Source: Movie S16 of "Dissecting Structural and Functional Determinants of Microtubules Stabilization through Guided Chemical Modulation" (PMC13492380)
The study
The authors make paclitaxel analogues modified at position C7, measure how stabilizing agents affect the microtubule lattice, and test how motor proteins and the neuronal protein Tau behave on the resulting microtubules.

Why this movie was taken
It belongs to a cell-free series comparing Tau binding on microtubules stabilized in different ways. Unlabelled (biotinylated) porcine brain microtubules are fixed to a glass coverslip in a flow chamber. Purified Tau441 tagged with mCherry is added at 10 nM, then at 40 nM in a second 4 min video of the same area. TIRF microscopy shows mCherry fluorescence, displayed in orange; the microtubules themselves carry no fluorescent label. Single panel, one image about every 7 s, printed clock 00:00:00 to 00:03:58, scale bar 5 µm. File order suggests microtubules stabilized with GMPCPP, a slowly hydrolysed GTP analogue, and 10 nM Tau, but neither is printed in the frames, so both stabilizer and concentration are uncertain.

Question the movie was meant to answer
Where along the stabilized microtubules is Tau signal found, and does its distribution or intensity change over time?

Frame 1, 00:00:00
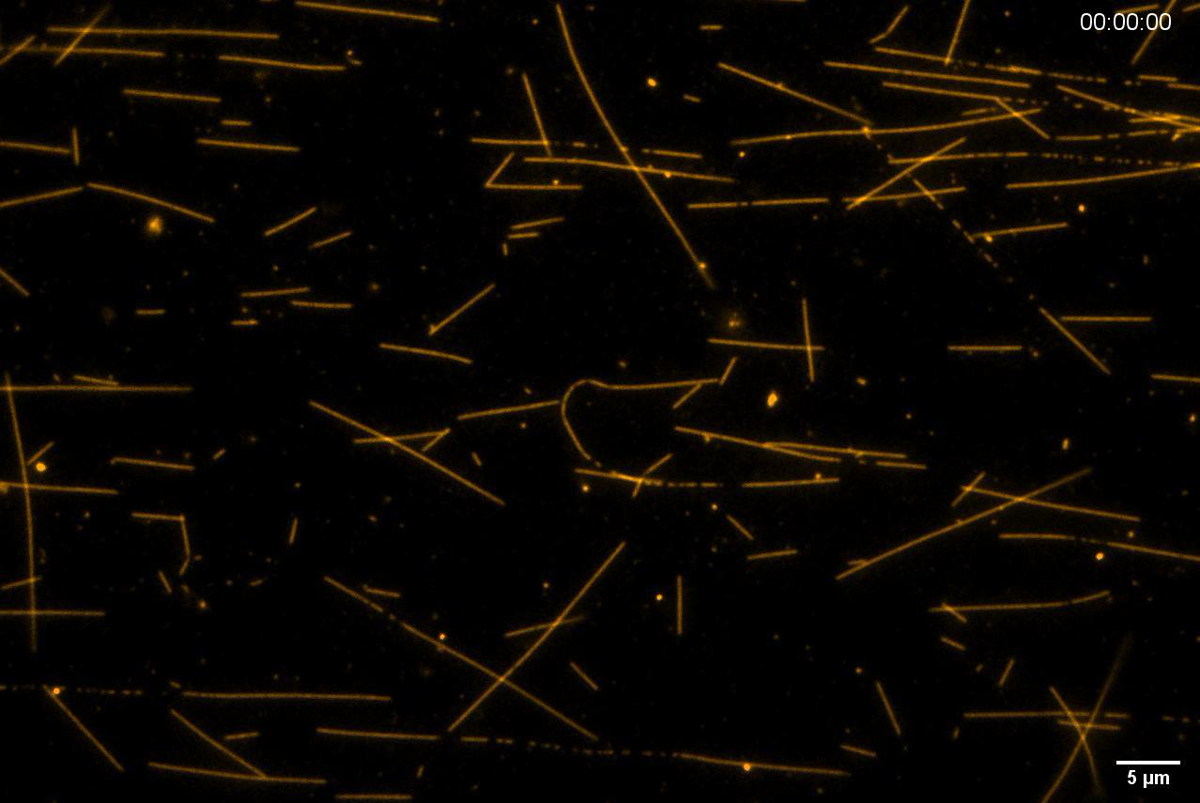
Tau441, the longest human brain isoform, is a disordered protein whose repeat region runs along the outer face of microtubule protofilaments, bridging neighbouring tubulins. In other work, single molecules stay bound for seconds (PMC13714281), and Tau also gathers cooperatively into dense, sharply bounded envelopes that restrict motor access. Envelopes form on lattices that are compacted or can be, including taxol lattices, but hardly on irreversibly expanded GMPCPP lattices (PMC13619133). The pattern of Tau therefore reports on the lattice beneath it.

There are no cells or motors here, only surface-attached microtubules and Tau exchanging with solution; a microtubule is visible only where Tau sits on it. Tau has already bound at clock zero. The file catalogued just before this one shows the same microtubules loading from darkness: speckles land all along them, then some patches lengthen and merge. Its last frame matches this one gap for gap, so this is probably the second video, at 40 nM rather than 10 nM.

Tau coats most filaments fairly evenly, including one bent into a hook. A minority still carry sharply bounded patches and dots separated by gaps of up to about 3.7 µm, where the signal above background is only about a tenth of that on coated lattice. Because patches line up along continuous tracks that were speckled throughout the earlier loading, the gaps are most simply intact lattice with little Tau. Isolated bright spots are probably Tau or tubulin aggregates.

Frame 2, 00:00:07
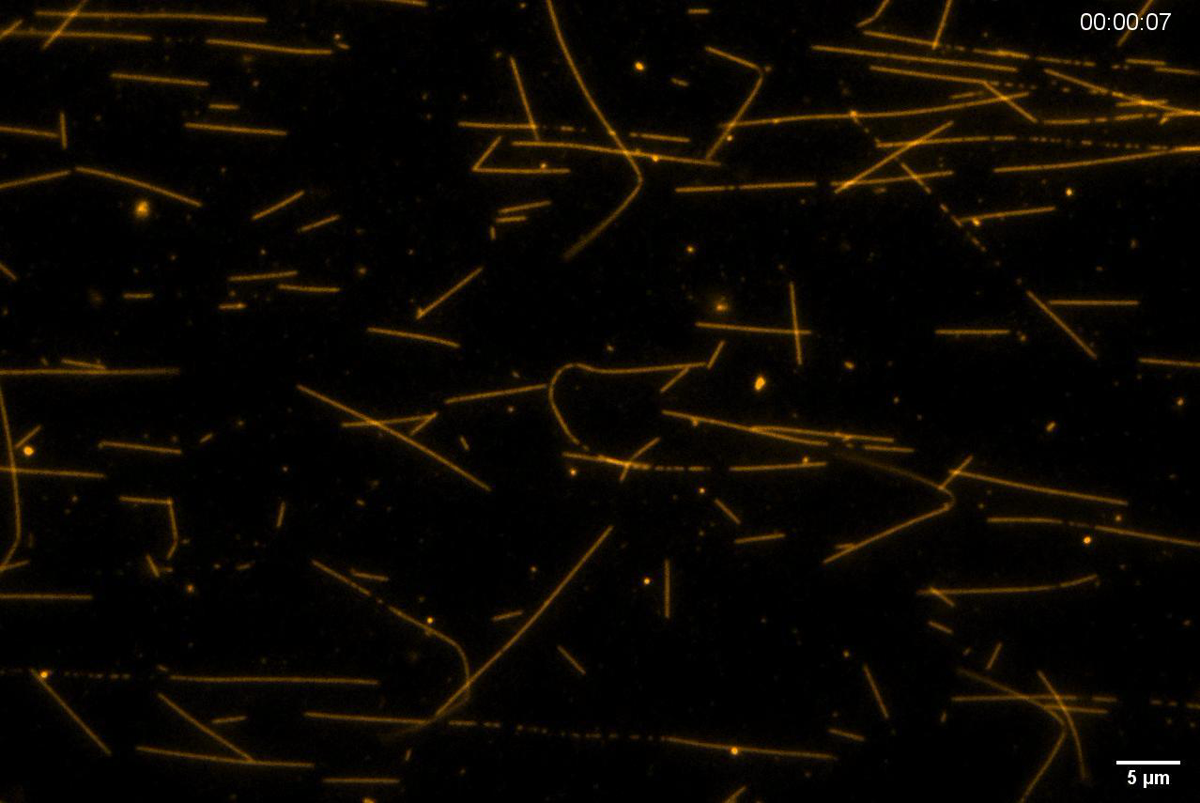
A pulse of fluid bends the loosely held microtubules, probably as fresh, more concentrated Tau solution is pushed into the chamber. In at least six long filaments, one part stays anchored while a free stretch, up to about 9 µm long, folds back around a tight curve. These free stretches all swing toward the same side of the chamber, and the whole field shifts by about 1.5 µm. Stiff filaments would not do this by thermal motion. Some free ends look fainter, probably because they lifted out of the thin TIRF layer rather than lost Tau; coated lattice dims by about 10% overall, as slight defocus would produce.

Tau stays continuous around the bends, with no obvious enrichment or break at this resolution, so the lattice bends without visibly snapping. Well-anchored neighbours and the dashed rows hold their places. The gaps between Tau patches have hardly narrowed, so whatever new Tau has arrived has not yet changed the coverage.

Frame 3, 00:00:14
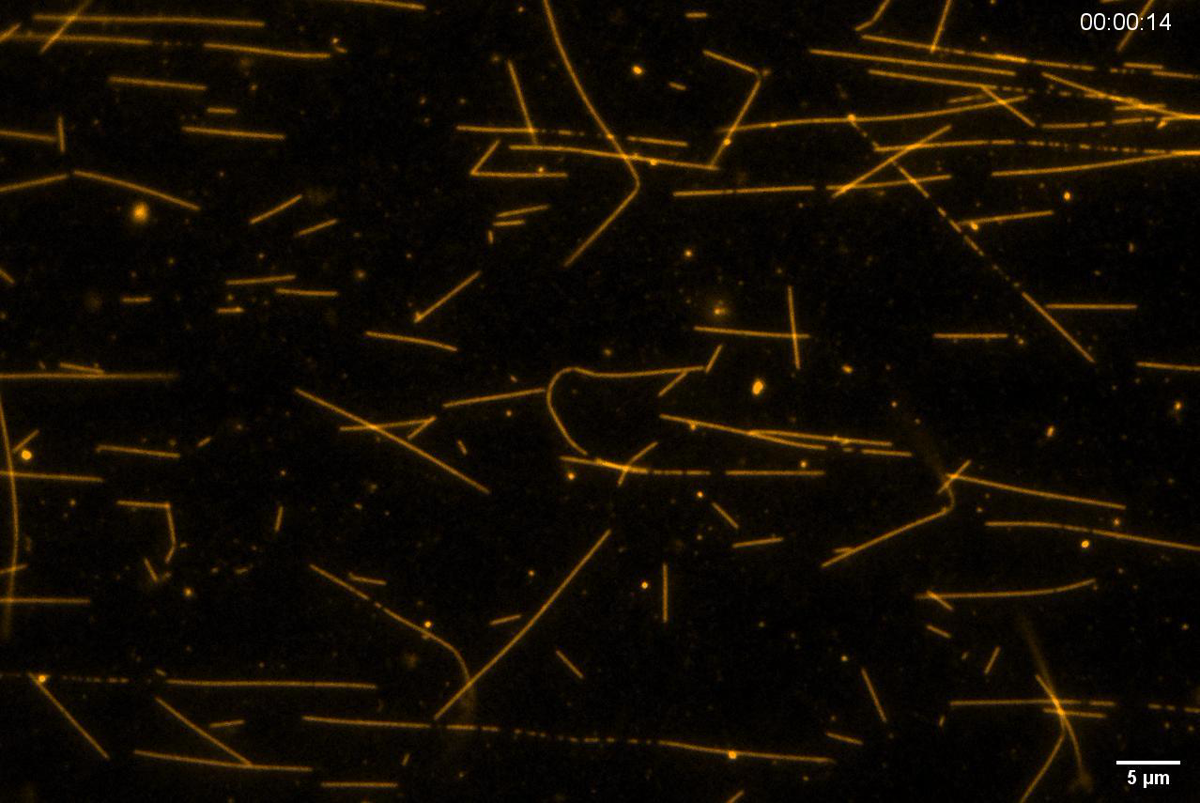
The flow that bent the loose microtubules has probably eased, and their stiffness is springing them back. Microtubules have millimetre-scale persistence lengths in other work, so a few micrometres of free filament should recoil elastically within seconds. At the left edge, a hooked free end now extends nearly straight. Three other folded stretches, two on the right and one at lower centre, have swung partway back and become dim smears, which supports the idea that they move and rise out of the TIRF layer.

Not every bend recovers. Two sharply folded filaments near upper centre keep their kinks, and their free arms are now crisp, so the surface has probably caught them, perhaps through biotin tags.

Tau is now arriving. The solution background rises, and coated lattice is slightly brighter than at the start, partly because focus has recovered. Some Tau patches begin to extend: a few gaps, clearest on the long diagonal at upper right, have narrowed by about half, with bright lattice advancing inward from the flanking patches. Most gaps remain open.

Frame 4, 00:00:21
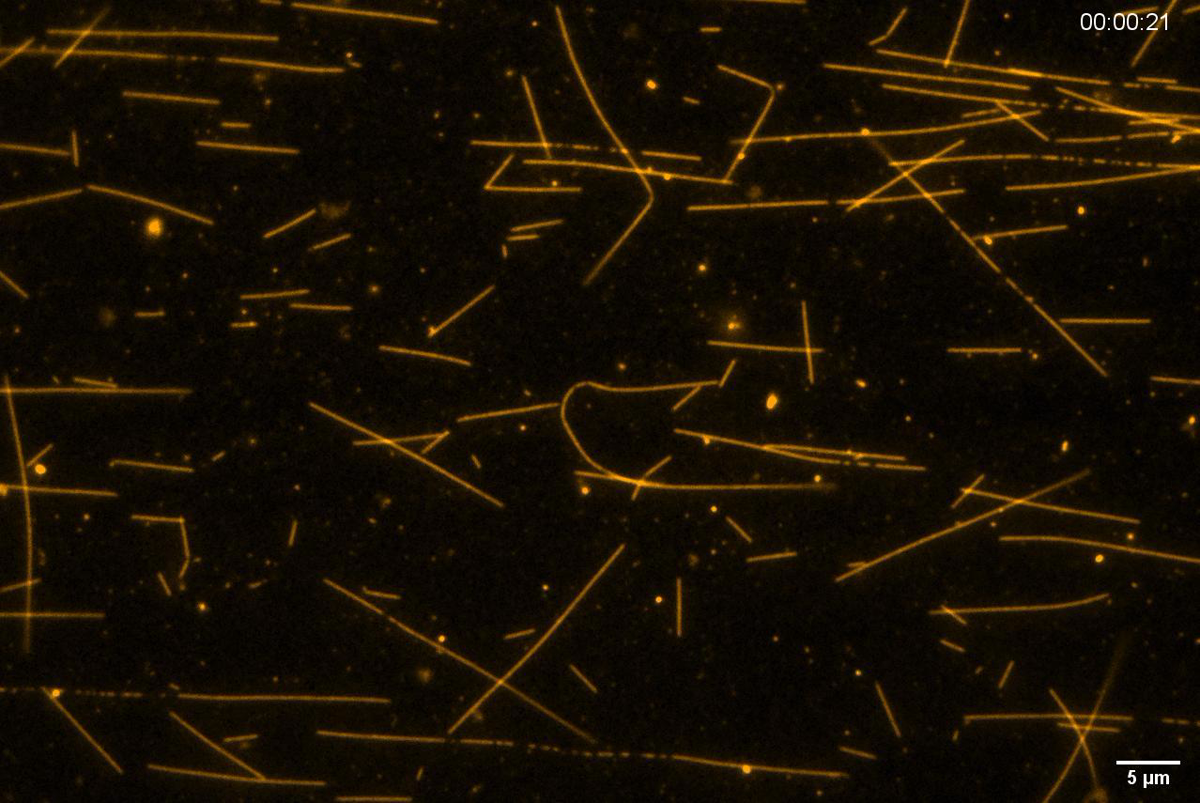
Tau patches are now growing into the bare lattice on some microtubules. Along the long diagonal at upper right, the uncovered part of the dashed stretch falls from about half to a fifth in one interval, and its widest gaps narrow from their edges inward. The row below the central hook fills completely, and the hook's curved arm now joins it in one unbroken line, so these are probably one microtubule. This is cooperative-looking growth: Tau adds best beside Tau already bound. Background Tau is still rising, as expected if fresh Tau is reaching the lattice. The long rows at lower left and bottom keep most of their gaps, so filling differs between filaments in the same solution.

The filled row also shifts slightly and ends in a blurred tip, so it has probably come partly off the glass. Loosening and filling may be linked, but a single case cannot show that.

The bent microtubules continue their elastic recovery. At right centre and lower centre they have sprung straight and lie sharp along nearly their full length, so the lattice survived and Tau stayed bound; the dimness came from lifting out of the TIRF layer. At lower right one arm is still faint. The kinks at and just right of upper centre persist.

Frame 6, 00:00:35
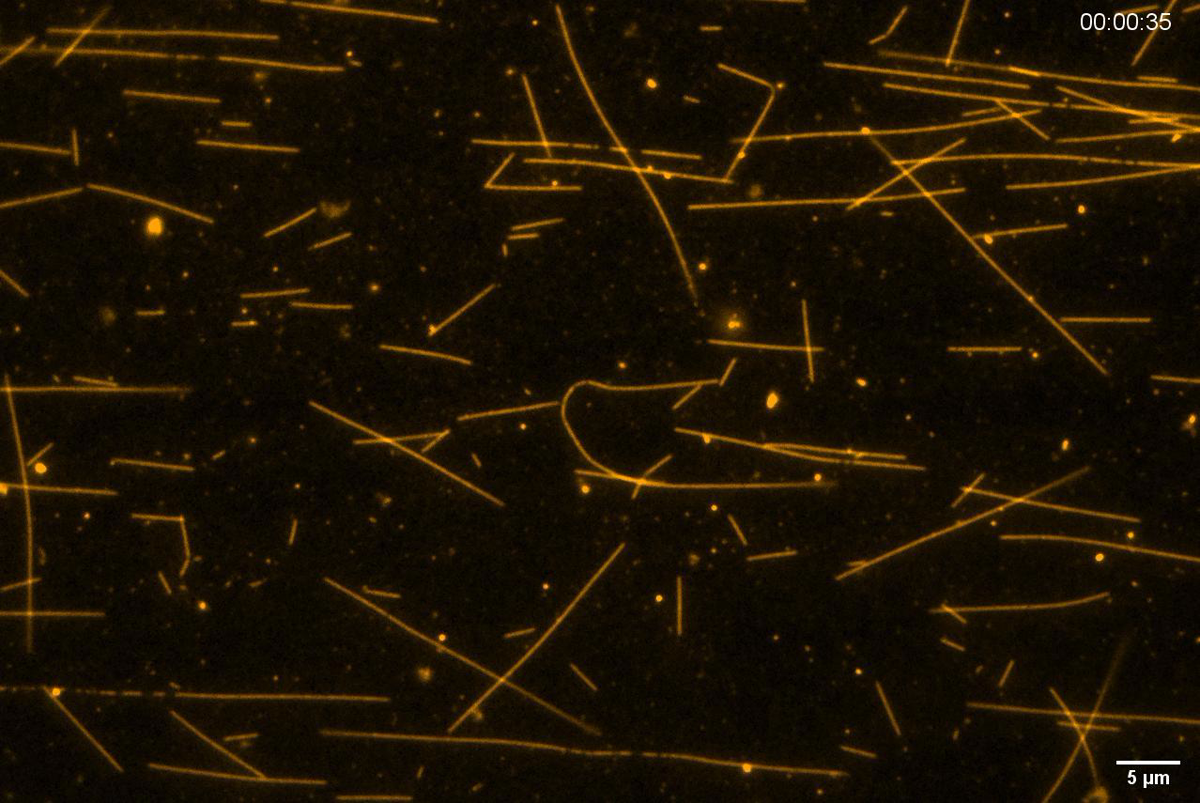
Tau patches merge across most of the remaining gaps. Between 21 and 35 s the diagonal at upper right becomes continuous, and the uncovered part of the dashed stretch falls from about 40% to 6% in the upper-right row and from nearly half to 7% in the long bottom row. Gaps narrow from both edges, then often close abruptly: several stretches of 0.5–1.3 µm fill within a single 7 s interval. Slow edge growth followed by rapid closure fits cooperative binding with more Tau available. The lower-left row lags, still about half uncovered, so arrival of Tau is not the only limit; lattice state or attachment may differ between filaments.

Some filaments loosen as they fill. The left end of the bottom microtubule and one upper-right filament turn faint at the tip, and the lower-right track changes angle as it becomes continuous. Partial release from the glass may ease Tau binding, or Tau may strain the lattice off its tethers; this is a guess.

The surface catch on the kinked microtubule at upper centre has given way. By 28 s its free arm has sprung into a smooth, gentle curve with Tau still along it, so its lattice stored the bending energy without visibly breaking. Its neighbour just to the right keeps its fold.

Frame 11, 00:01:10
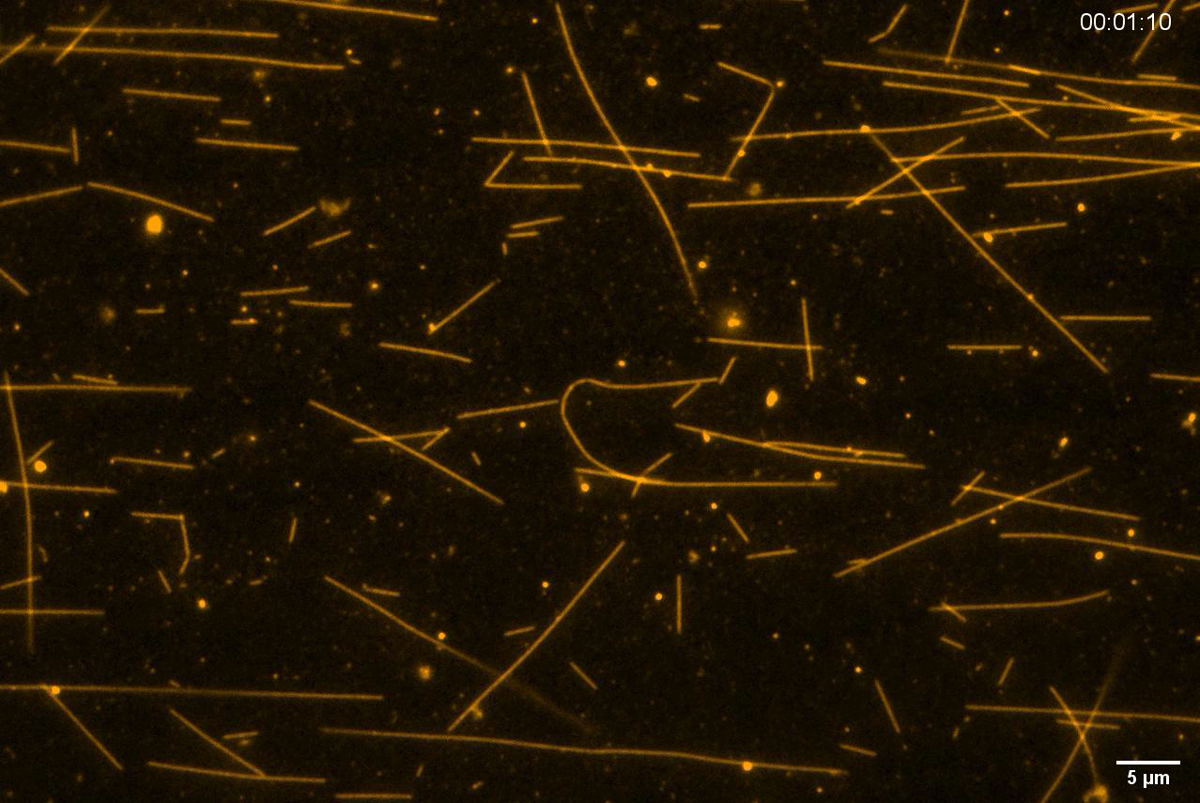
Tau completes its coverage of the last dashed long microtubules, one at a time. The lower-left row is about half uncovered at 35 s; a stretch originally over 3 µm wide closes by 42 s, and the part nearest the field edge closes last, by 1:03. The last gap in the long bottom row closes at 56 s and the last one at upper centre by 1:10. Flanking patches neither tilt nor blur as this happens, so Tau is spreading over lattice already in place. Meanwhile, stretches coated from the start barely brighten, staying within about 10% of their first value. Extra Tau therefore goes mainly into extending the coat, not thickening it, as expected if coated lattice is nearly full.

A scatter of very short pieces at left does not join up, which suggests they are separate fragments with no lattice between them.

Meanwhile, one arm of the crossed pair at lower centre-left has probably come loose: sharp at 49 s, it is a dim smear from 56 s onward, while its other half and its partner stay crisp. That suggests lifting out of the TIRF layer, not local Tau loss. The distinct patches seen earlier have merged, so their boundaries can no longer be seen.

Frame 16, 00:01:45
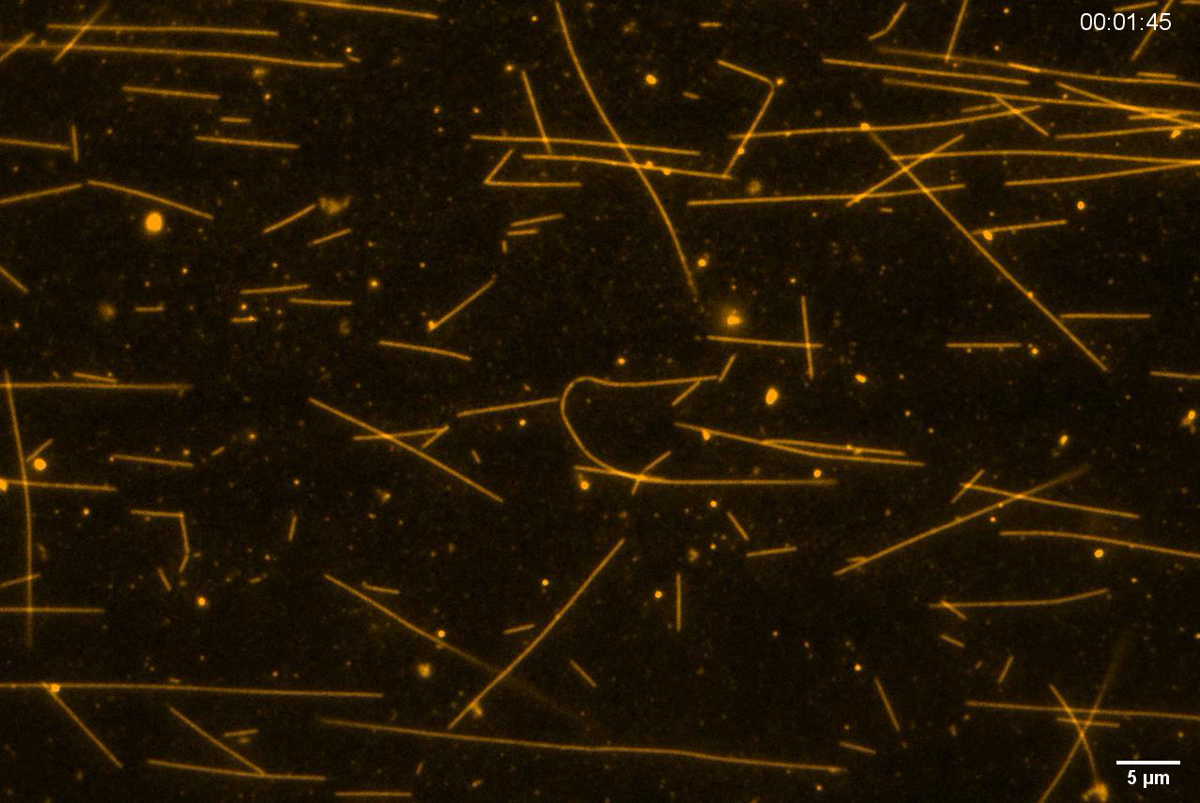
Tau binding now looks close to a steady state: the filaments that became continuous by 1:10 stay continuous, no gaps reopen, and brightness barely changes along or between them. Individual Tau molecules are probably still exchanging with solution, but seven-second sampling of densely coated lattice cannot show that turnover. Even coating now does not mean Tau lacks cooperative patches; it shows only that the earlier, sharply bounded patches have merged into one coat.

What changes is attachment to the glass. The left end of the long bottom microtubule blurs from about 1:31 and shifts sideways, and the upper end of the long diagonal at right becomes a faint smear by 1:45. Both probably lost surface tethers and lifted partly out of the TIRF layer, because their anchored stretches keep normal Tau signal. The earlier loose arms remain dim.

A bright particle on the bottom microtubule vanishes between 1:24 and 1:31, leaving continuous Tau beneath. It was probably a detachable aggregate, not a stable Tau cluster on the lattice.

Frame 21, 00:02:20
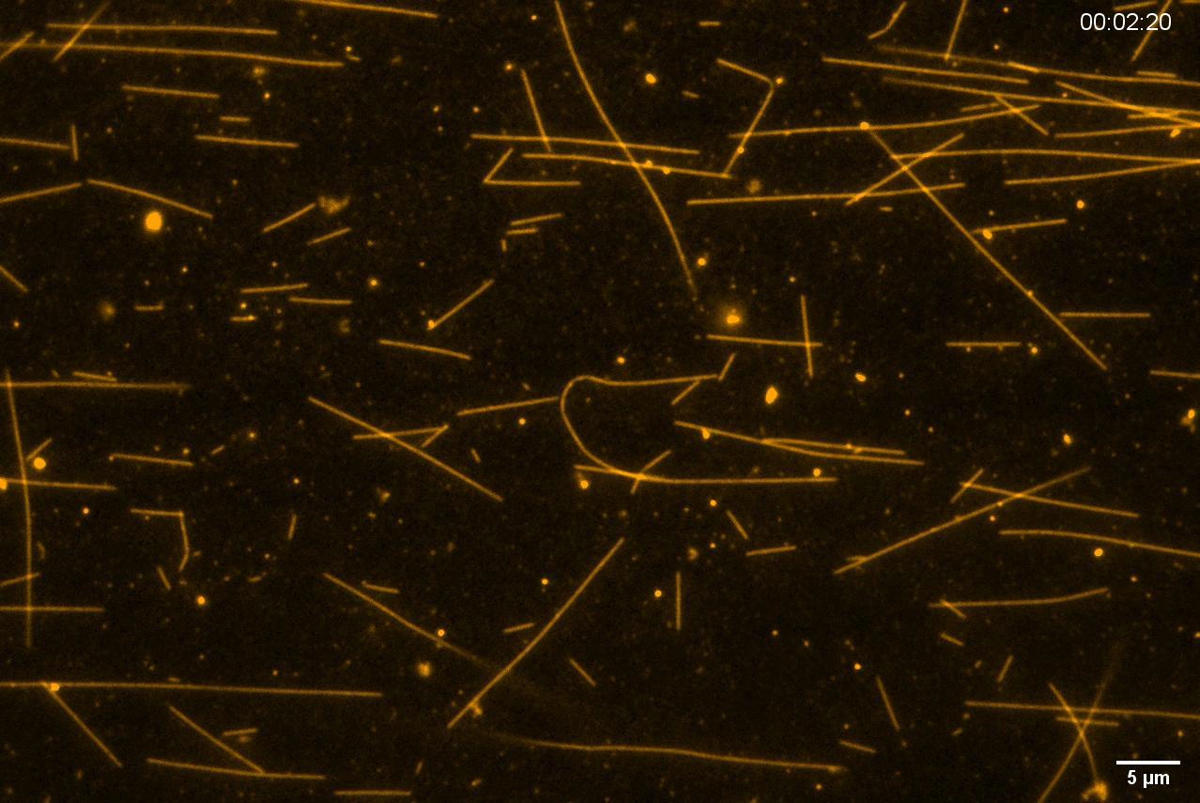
Tau coating still looks steady, while surface tethers keep failing and re-forming. On the long bottom microtubule, roughly 12 µm of the left end fades between 1:45 and 1:52 and stays faint through 2:20, so the detachment begun at 1:31 has now spread. The visible part ends in a gradual taper. A filament tilting away from the glass would produce this, since TIRF excitation decays over a few hundred nanometres; a break or local Tau release would more likely leave a sharp edge. A free end this long can wander by about half a micrometre from thermal bending alone, enough to leave that layer.

The diagonal at right shows the reverse: its smeared upper arm is sharp to the tip again by 2:20. Its return with Tau signal like that of the anchored part supports reversible lifting with Tau still bound.

The loose arms at lower centre-left and lower right remain dim. Anchored filaments show no new gaps or bounded Tau patches.

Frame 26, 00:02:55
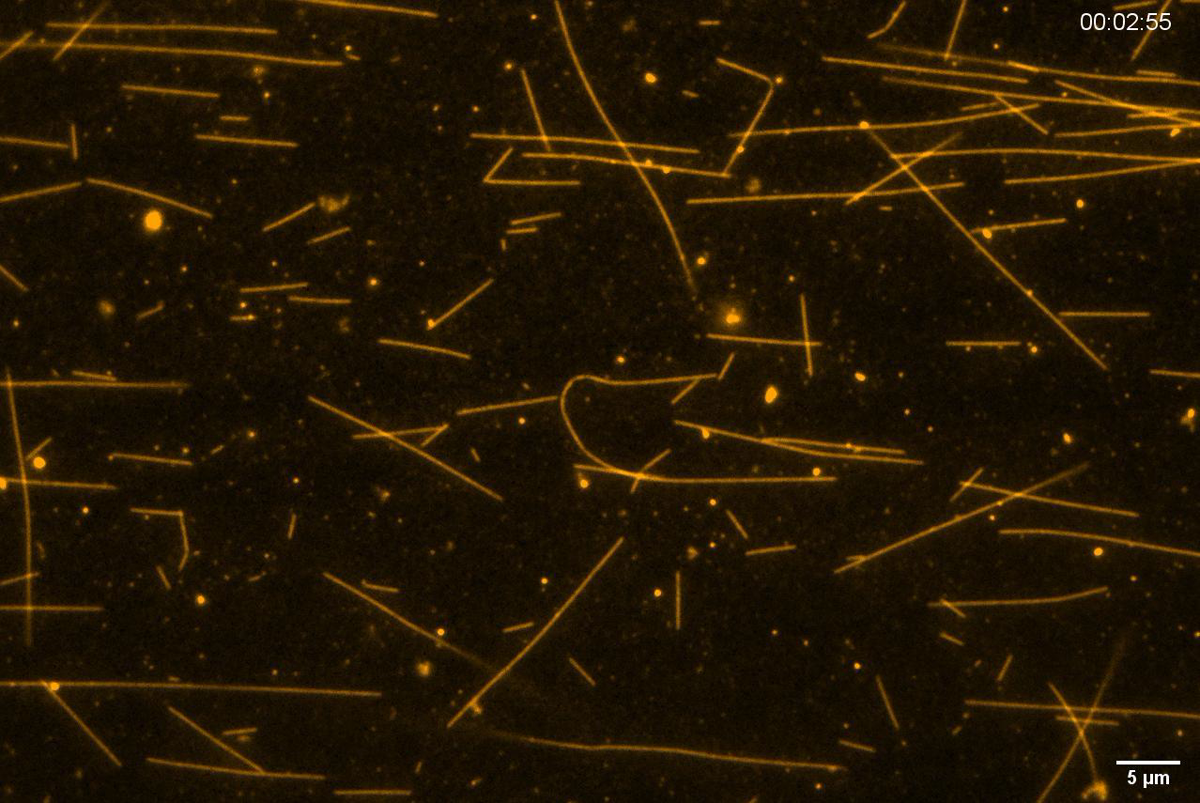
Tau coverage remains at its plateau: anchored microtubules keep continuous, fairly even signal, with no new gaps or bounded patches. Continued Tau exchange could go on without changing this average.

The loose arm of the crossed pair at lower centre-left gives the best new evidence. At 2:34 it briefly reappears as a straight, continuous streak well beyond the crossing, then fades again by 2:41. Tau was therefore still on that arm, which strengthens the case that it dims by leaving the TIRF layer; unbinding and reloading along its whole length within seconds would be a less likely explanation. The bottom microtubule's left end is also traceable farther at 2:34, then fades.

At left, a microtubule about 2 µm long pivots by roughly 25° between 2:20 and 2:34 and then holds its new angle. It probably turned about one tether before another surface contact caught it. One diagonal's upper tip at upper right dims only at 2:55, too recent to interpret firmly.

